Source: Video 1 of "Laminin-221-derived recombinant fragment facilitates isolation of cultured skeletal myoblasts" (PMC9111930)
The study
The authors test a way of isolating myoblasts (muscle progenitor cells) from mouse and rat skeletal muscle. Enzymatically digested muscle is plated on dishes coated with iMatrix-221, a recombinant E8 fragment of human laminin-221; non-adherent cells are removed after 2 h at 37 °C and the adherent cells are grown on.

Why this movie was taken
It belongs to the differentiation test of the mouse cells (lower-limb muscle of six-week-old C57BL/6J mice, no genetic modification). Cells from iMatrix-221-coated dishes were re-seeded in slide chambers, kept one day in growth medium, then switched to differentiation medium (2% horse serum) and viewed live about 7 days later. Single panel, phase contrast, no fluorescent marker; the pink-purple tint is not a stain described in the paper. No clock or scale bar is visible in the frames supplied; frame interval, playback speed and magnification are not stated.

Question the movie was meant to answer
After a week in differentiation medium, what do the cells look like, and what, if anything, do they do during the recording?

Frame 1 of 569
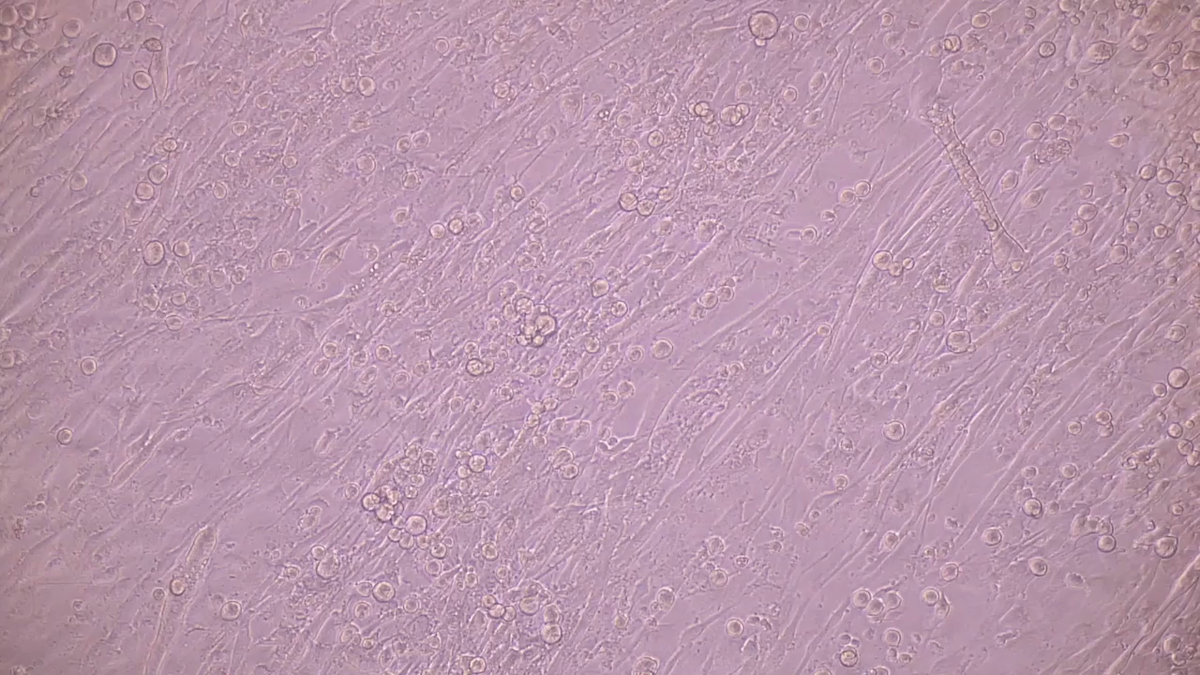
This culture is primary mouse muscle progenitors pushed to become muscle. In myogenic cultures generally, low serum withdraws growth signals, so myoblasts leave the cell cycle under MyoD and myogenin, align, and fuse through myomaker and myomerger into multinucleated myotubes. These then assemble actin and myosin into sarcomeres and build the membrane and calcium-release machinery that couples excitation to contraction. The test is whether cells selected by adhesion to laminin-221 fragments, which myoblasts probably grip mainly through α7β1 integrin, can complete that programme; live viewing can reveal function, as movement, that a still cannot.

After about a week, the cells form a dense layer of long, thin, largely parallel processes, consistent with aligned myotubes, although nuclei and striations cannot be resolved well enough to separate them from elongated myoblasts or fibroblasts. One thick, granular, tube-like cell lies across that common axis, with broadened ends that may anchor it to the layer; it could be a mature myotube or one that is retracting and degenerating. Many rounded cells sit on or among the elongated ones, singly and in clusters; they may be unfused progenitors, loosely attached cells or dying ones. A single frame cannot show whether any cell contracts.

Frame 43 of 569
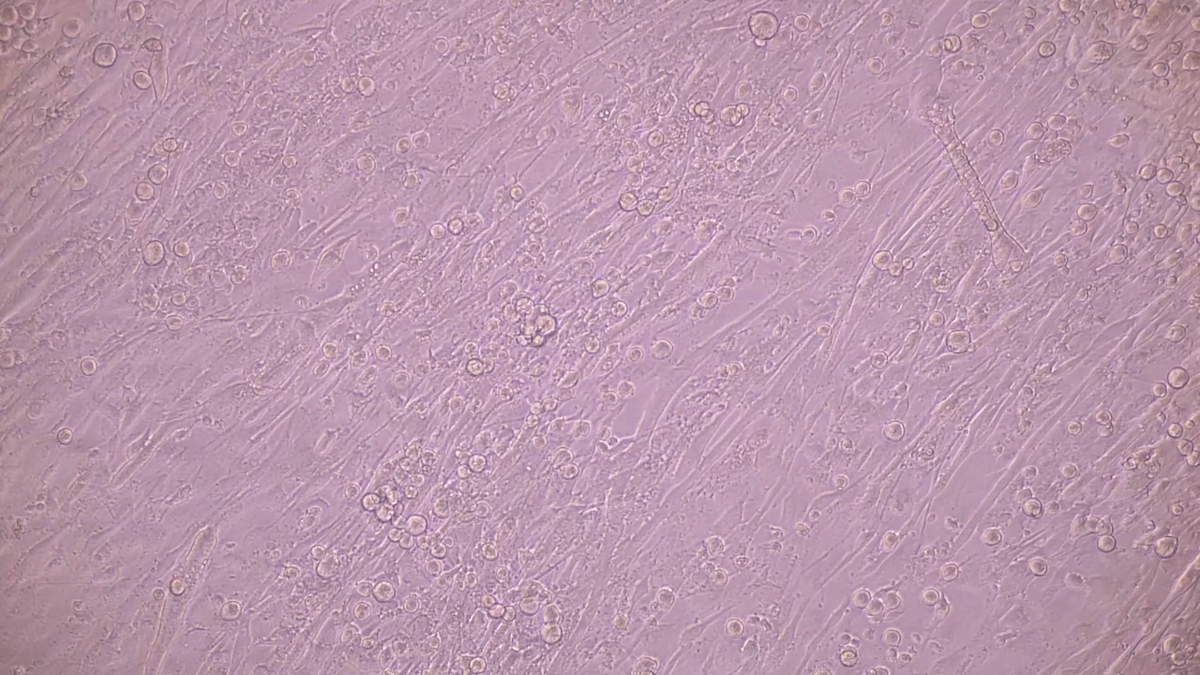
Some of these cells already work as muscle. A long tube on the common axis, running from beneath the outlying clusters of rounded cells to just below the central cluster, twitches near frames 9 and 40. Its two halves are drawn toward each other, and the row of small rounded cells on it is carried along the axis by about a sixth of a cell diameter and back. A second group of elongated cells, at the edge of the field, twitches near frames 2, 13, 23 and 34. Most of the layer, including the thick tube-like cell, stays still.

Each shortening starts within one or two frames and is largely over about four frames later, which fits a muscle twitch and not crawling or retraction. It implies working sarcomeres and calcium release, so these two units are almost certainly myotubes, although their nuclei are not resolved. Each twitch probably follows a spontaneous action potential, as recorded from contracting rat myotubes grown without neurons (PMC5095645); this movie reports neither voltage nor calcium. The rounded cells are probably passive riders.

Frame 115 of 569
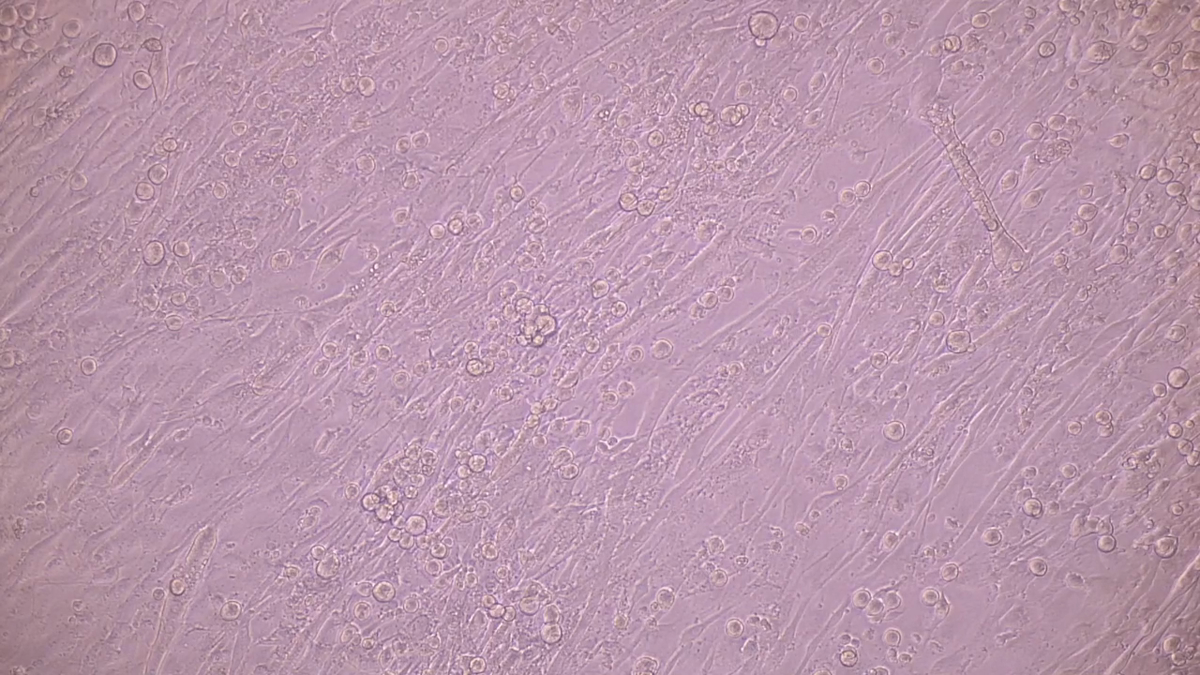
Two groups of muscle cells keep twitching on separate schedules. The edge group fires near frames 45, 58, 71, 83 and 106, and the axis tube under the row of rounded cells near frames 63 and 98. None of these twitches coincide, so no common pacemaker drives them. After each one the cells return to their resting outline, and the elongated cells around them keep their places. The thick tube-like cell does not shorten; only slender cells passing beside it jerk slightly, near frame 76.

A smaller patch carrying two rounded cells, between the two groups, moves one to two frames after some edge twitches (45, 71 and 106) but not clearly after others (58 and 83). It could be tugged, electrically triggered or coincident; the movie does not separate these.

The twitches also set the timescale: shortening and recovery within a few frames means that the recording spans seconds, too short to follow migration or fusion. Repeated shortening shows working excitation–contraction coupling in these cells, while the still cells may be resting, immature or not muscle.

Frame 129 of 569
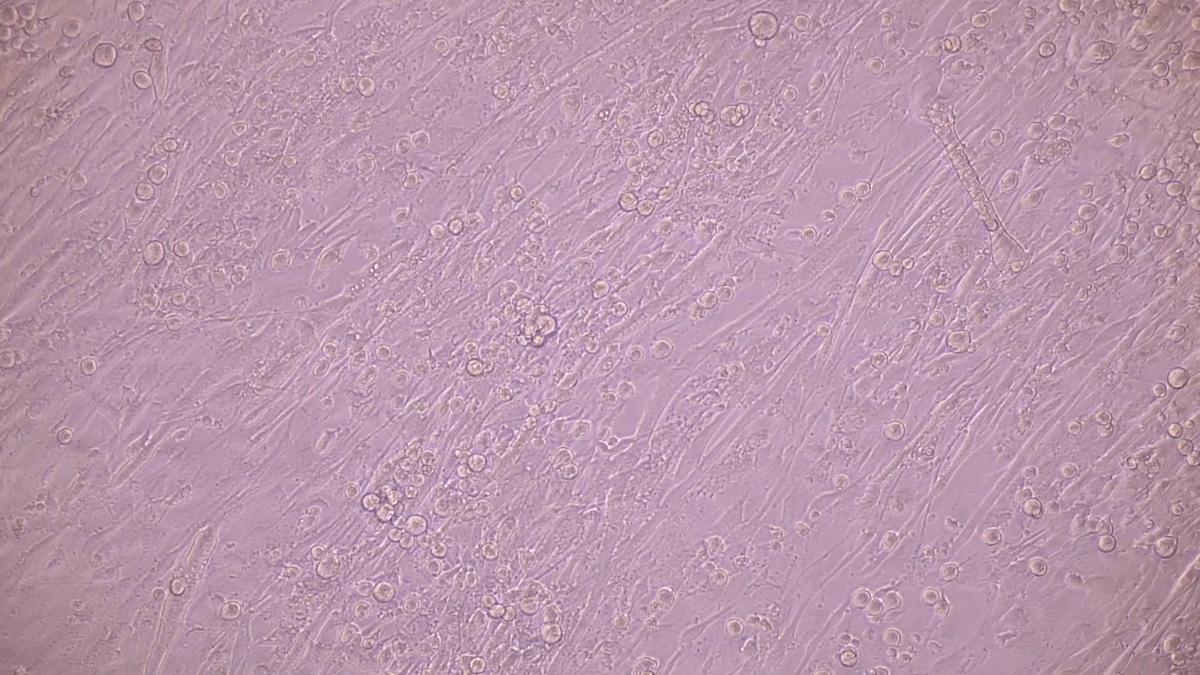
Both active muscle units twitch within this short stretch: the axis tube near frames 117 and 128, and the edge group near frame 120. The row of small rounded cells is carried toward the outlying clusters and back with each axis-tube twitch, while the thick tube-like cell and most aligned cells keep their length.

The two axis-tube twitches are only about 11 frames apart, yet the tube relaxes fully between them and pulls the row by a similar distance each time. Similar size fits an all-or-none action potential releasing a similar amount of calcium from the sarcoplasmic reticulum, and full relaxation means that calcium is pumped back before the next release. The edge group fires between them without the axis tube responding, so a pull or a signal does not spread across the layer here. At ordinary video speed, which is not stated, each twitch would last between one and two tenths of a second.

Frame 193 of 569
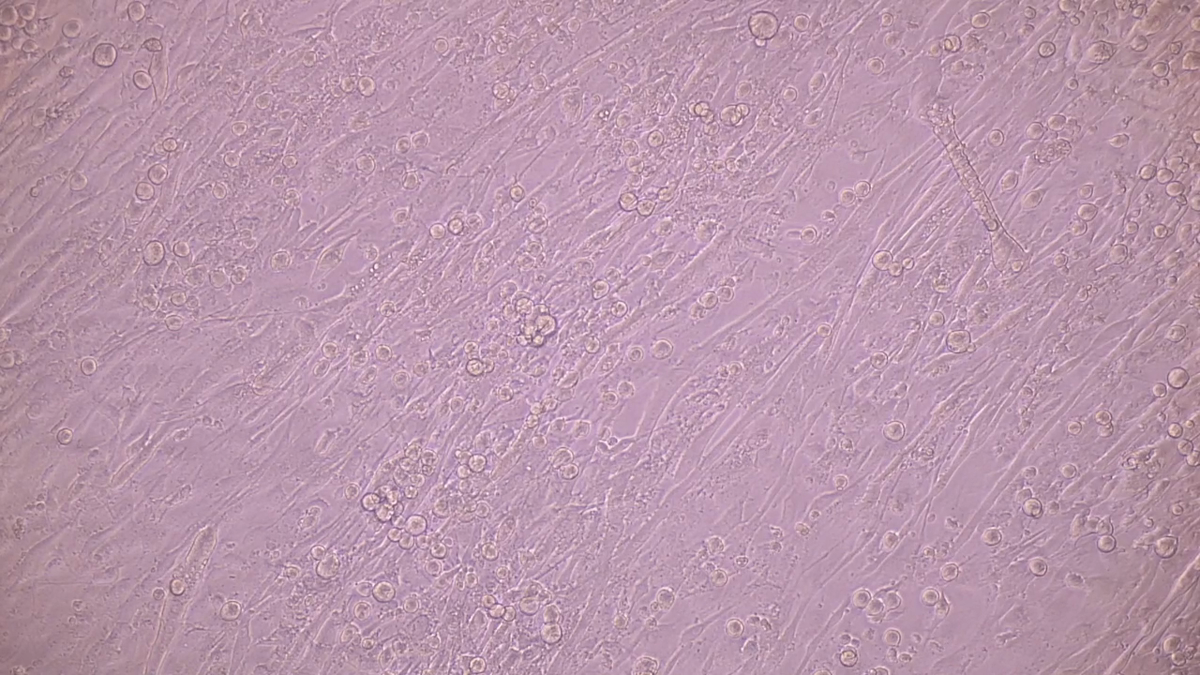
The edge group twitches once more, near frame 144, and then falls silent, while the axis tube fires near frames 167, 176 and 186. The edge group had been slowing, from about one twitch every 11 frames to gaps of 14 to 24, and has now stayed quiet for about 50 frames. It recovers from its last twitch with a slow tail and then lies still. It has probably stopped depolarising; sodium-channel inactivation or a drifting membrane potential could do that, but the movie shows only that contraction ended.

The axis tube does the reverse: after a pause of 39 frames it gives three twitches 9 to 10 frames apart. It still relaxes between them, so they are separate twitches and not a fused tetanus. Its row of rounded cells is carried back and forth with each one. The thick tube-like cell and most of the layer stay still.

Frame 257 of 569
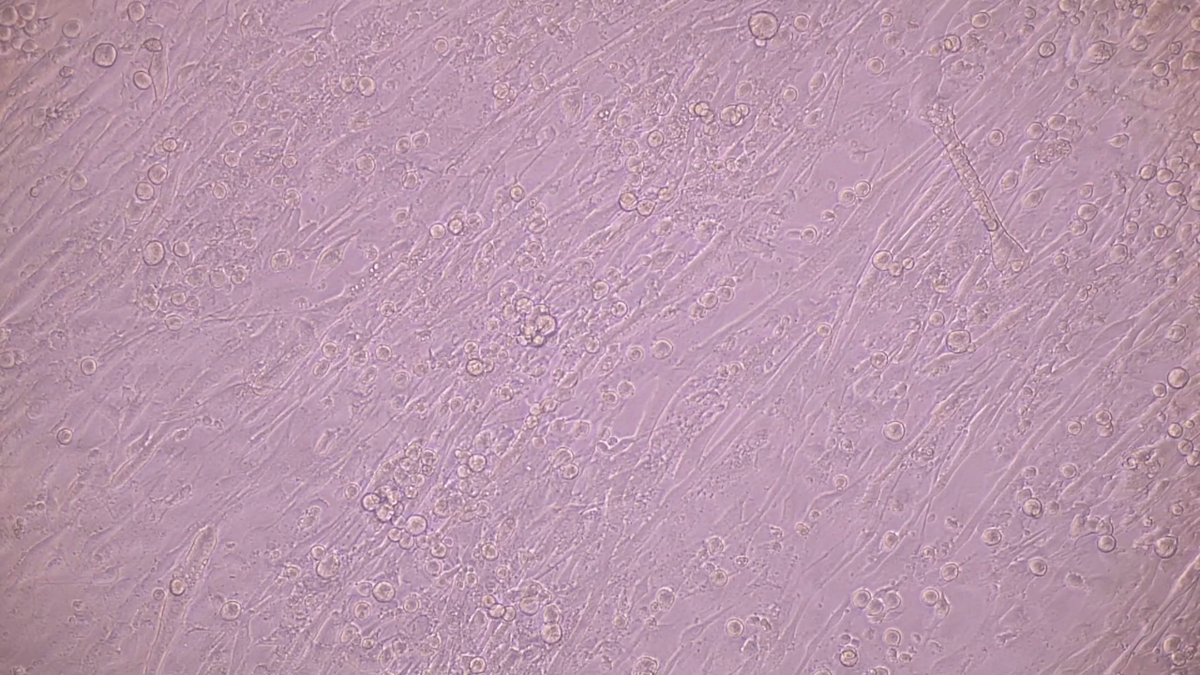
A further contractile unit becomes active. It overlaps the axis tube at the row of small rounded cells and continues past the central cluster, and it twitches near frames 207, 222, 236 and 250, every 14 or 15 frames. Its two halves converge on its own middle. The axis tube keeps its irregular timing, near frames 213, 224 and 255, and the edge group stays quiet.

The row of rounded cells reports both units, because they pull it in opposite directions: the axis tube draws it toward the outlying clusters, and the new unit draws it, about a third as far, toward the central-cluster side. The layer is therefore a set of force generators joined through shared attachments. They may be two overlapping myotubes, or branches of one tube that fire separately; other workers have considered failure of action potentials to spread between compartments of a branched myotube (PMC5095645). The recovery after each pull shows that the cells stay anchored. The thick tube-like cell stays still.

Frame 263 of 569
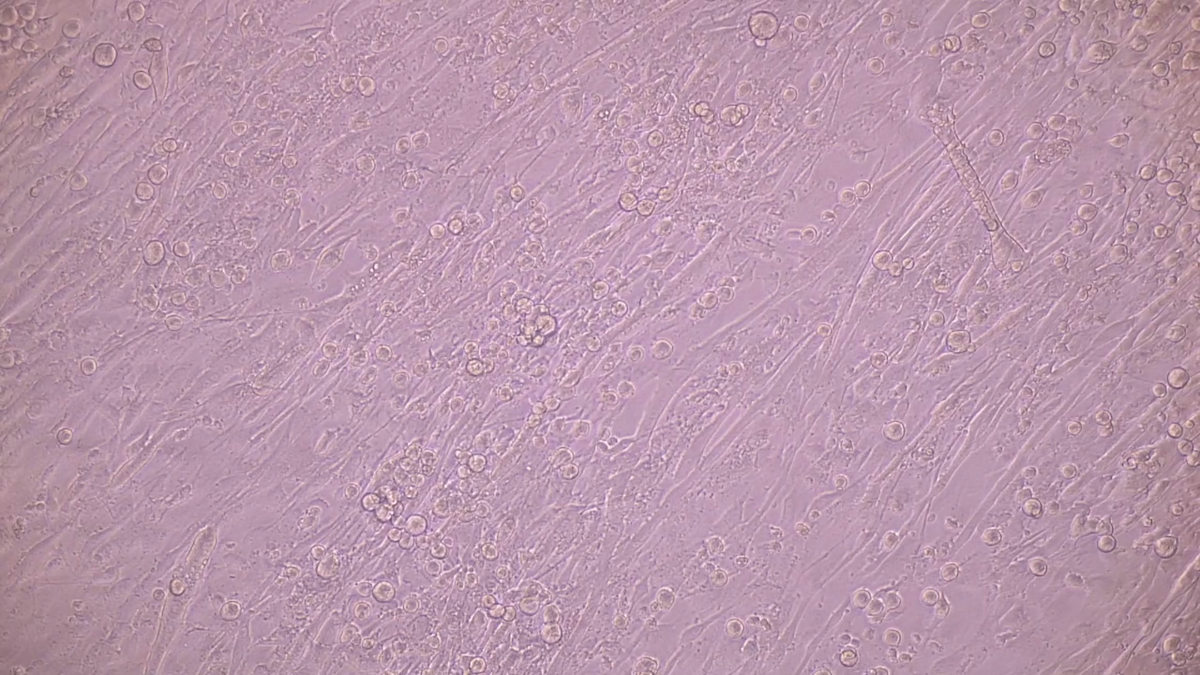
These six steps catch the end of one twitch and the start of another. The axis tube is finishing its relaxation from the twitch of frames 255–256, and the row of rounded cells settles back. Between frames 262 and 263 the overlapping unit past the central cluster shortens abruptly and pulls the row the other way. The thick tube-like cell and the wider layer do not move.

The unit goes from rest to a strong shortening in one frame. At ordinary video speed, which is not stated, that is about a thirtieth of a second, and it fits voltage-triggered calcium release along much of the tube's length. A slow calcium wave or actomyosin tension in a fibroblast would build up over many frames. Since the axis tube is at rest when this unit fires, the two are not sharing a single trigger here.

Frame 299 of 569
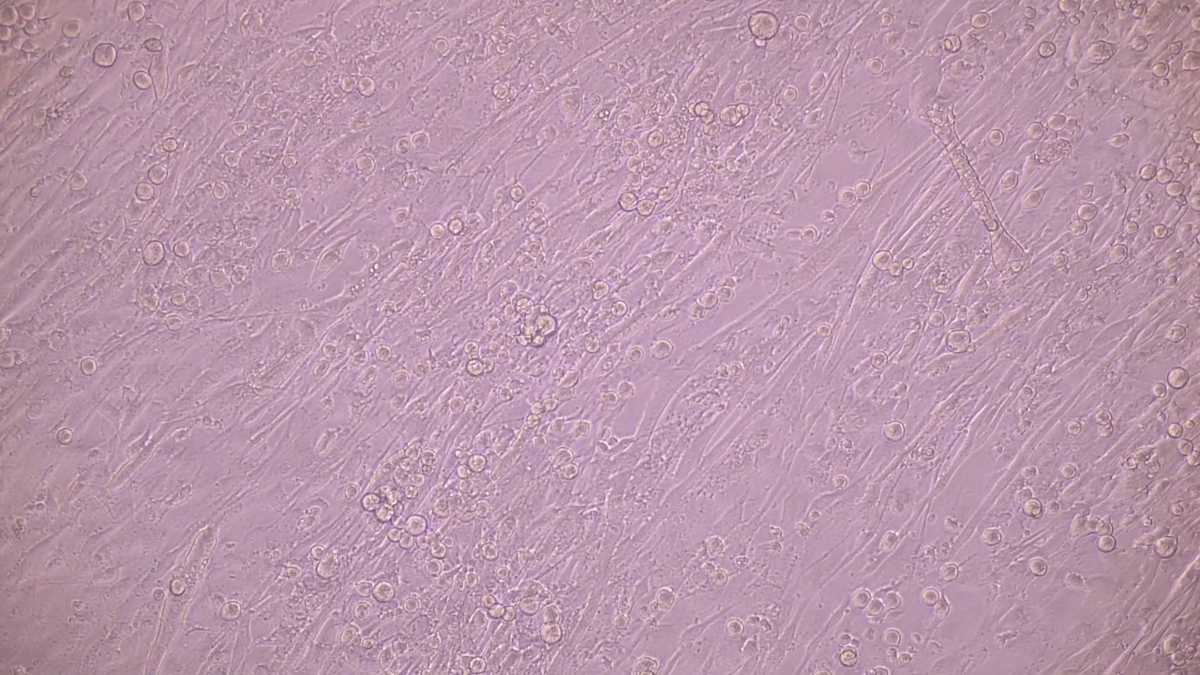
The two overlapping units keep twitching. The one past the central cluster relaxes from its frame 263 twitch within a few frames and fires again near frames 276 and 295; the axis tube fires near frames 267 and 294. The row of small rounded cells moves with each, toward the outlying clusters when the axis tube shortens and the other way when its neighbour does, so its changing appearance is real motion. The thick tube-like cell stays still.

The last two twitches are one frame apart, and the row follows the axis tube first. That could be chance, a mechanical pull on the neighbour or brief electrical spread. Other pairs of twitches in these units are separated by several frames, so any coupling is weak or inconsistent. Mature skeletal myotubes are expected to be electrically independent, but young rat cultures have shown synchronous bursts, which the authors ascribe to electrically connected tubes, possibly through unfinished fusion (PMC5095645). Here, activity stays confined to a few tubes and does not sweep through the layer as it would in a sheet of cardiomyocytes.

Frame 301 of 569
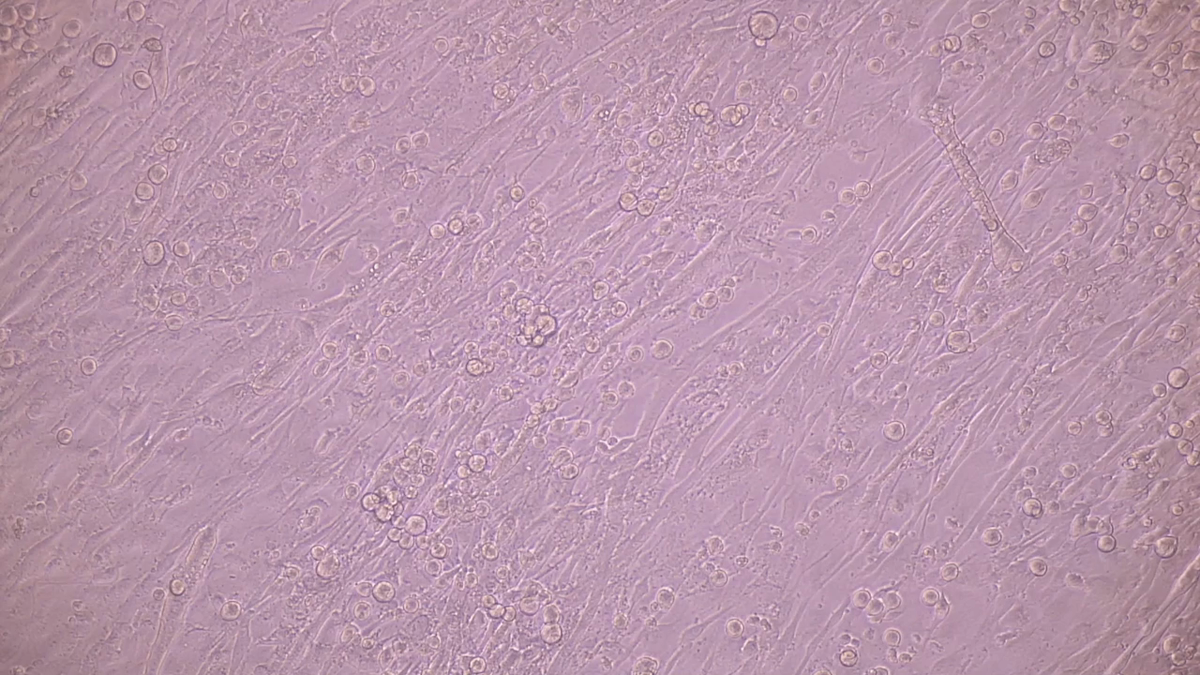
The culture shows no contraction over these two consecutive frame steps. The axis tube and its overlapping neighbour, which have just twitched, lie relaxed, and the row of rounded cells on them, the central clusters and the thick tube-like cell stay in place. Fine texture changes over the whole field at once, but no outline moves, so this is a video-compression refresh and not a twitch.

This adds little about function, because two steps at ordinary video speed, which is not stated, would cover less than a tenth of a second. The stillness is the resting phase between twitches: calcium has probably been returned to the sarcoplasmic reticulum, so that troponin and tropomyosin again keep myosin off actin. That the row is back at its resting place means that the last shortening left no lasting deformation.

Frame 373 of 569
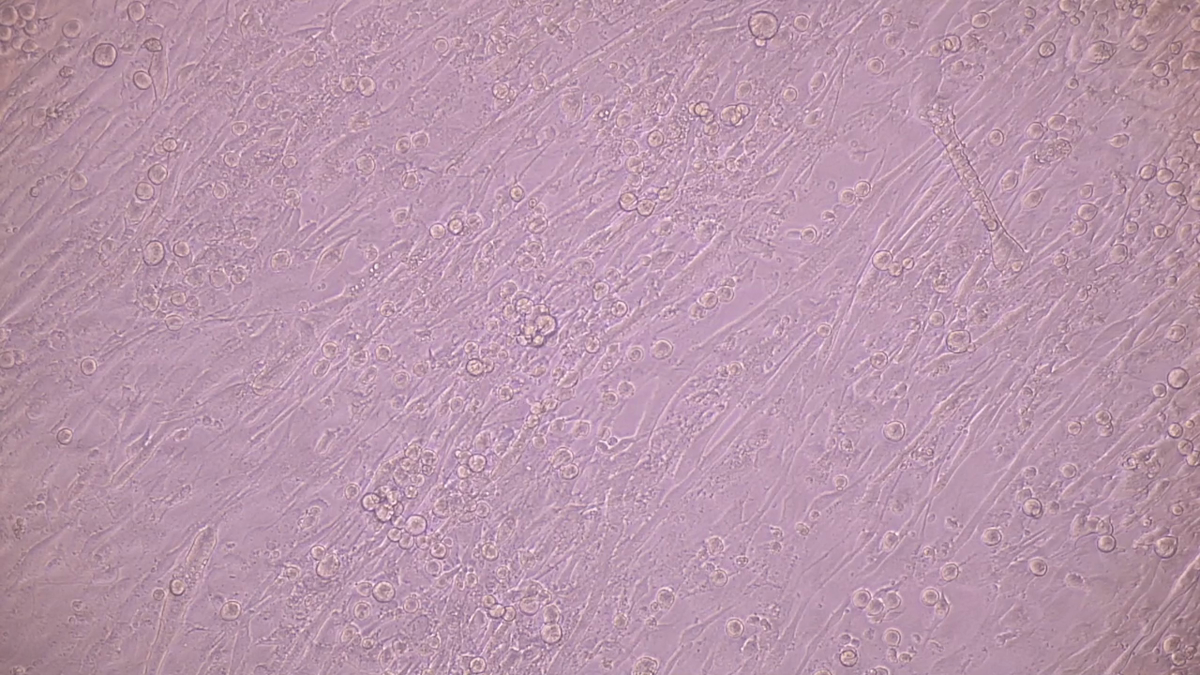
The axis tube twitches four more times, near frames 309, 321, 341 and 357, and new muscle cells join in. Near frame 360 a tube at the field margin, beyond the thick tube-like cell, gives one strong twitch that carries a large rounded cell by roughly a seventh of its diameter and lets it return. Slender cells passing beside the tube-like cell twitch weakly near frames 311, 321 and 335. The unit past the central cluster, active until frame 295, no longer fires on its own and makes only small movements with the axis tube. Activity therefore comes in bouts that begin and end separately in each tube.

Not every large cell contracts. A broad, blunt-tipped cell among the sparser cells keeps its tip and internal granules in place, and the thick tube-like cell keeps its length while its neighbours twitch. The unchanged blunt tip argues against a maintained contracture. It may be a resting or immature myotube, or not muscle.

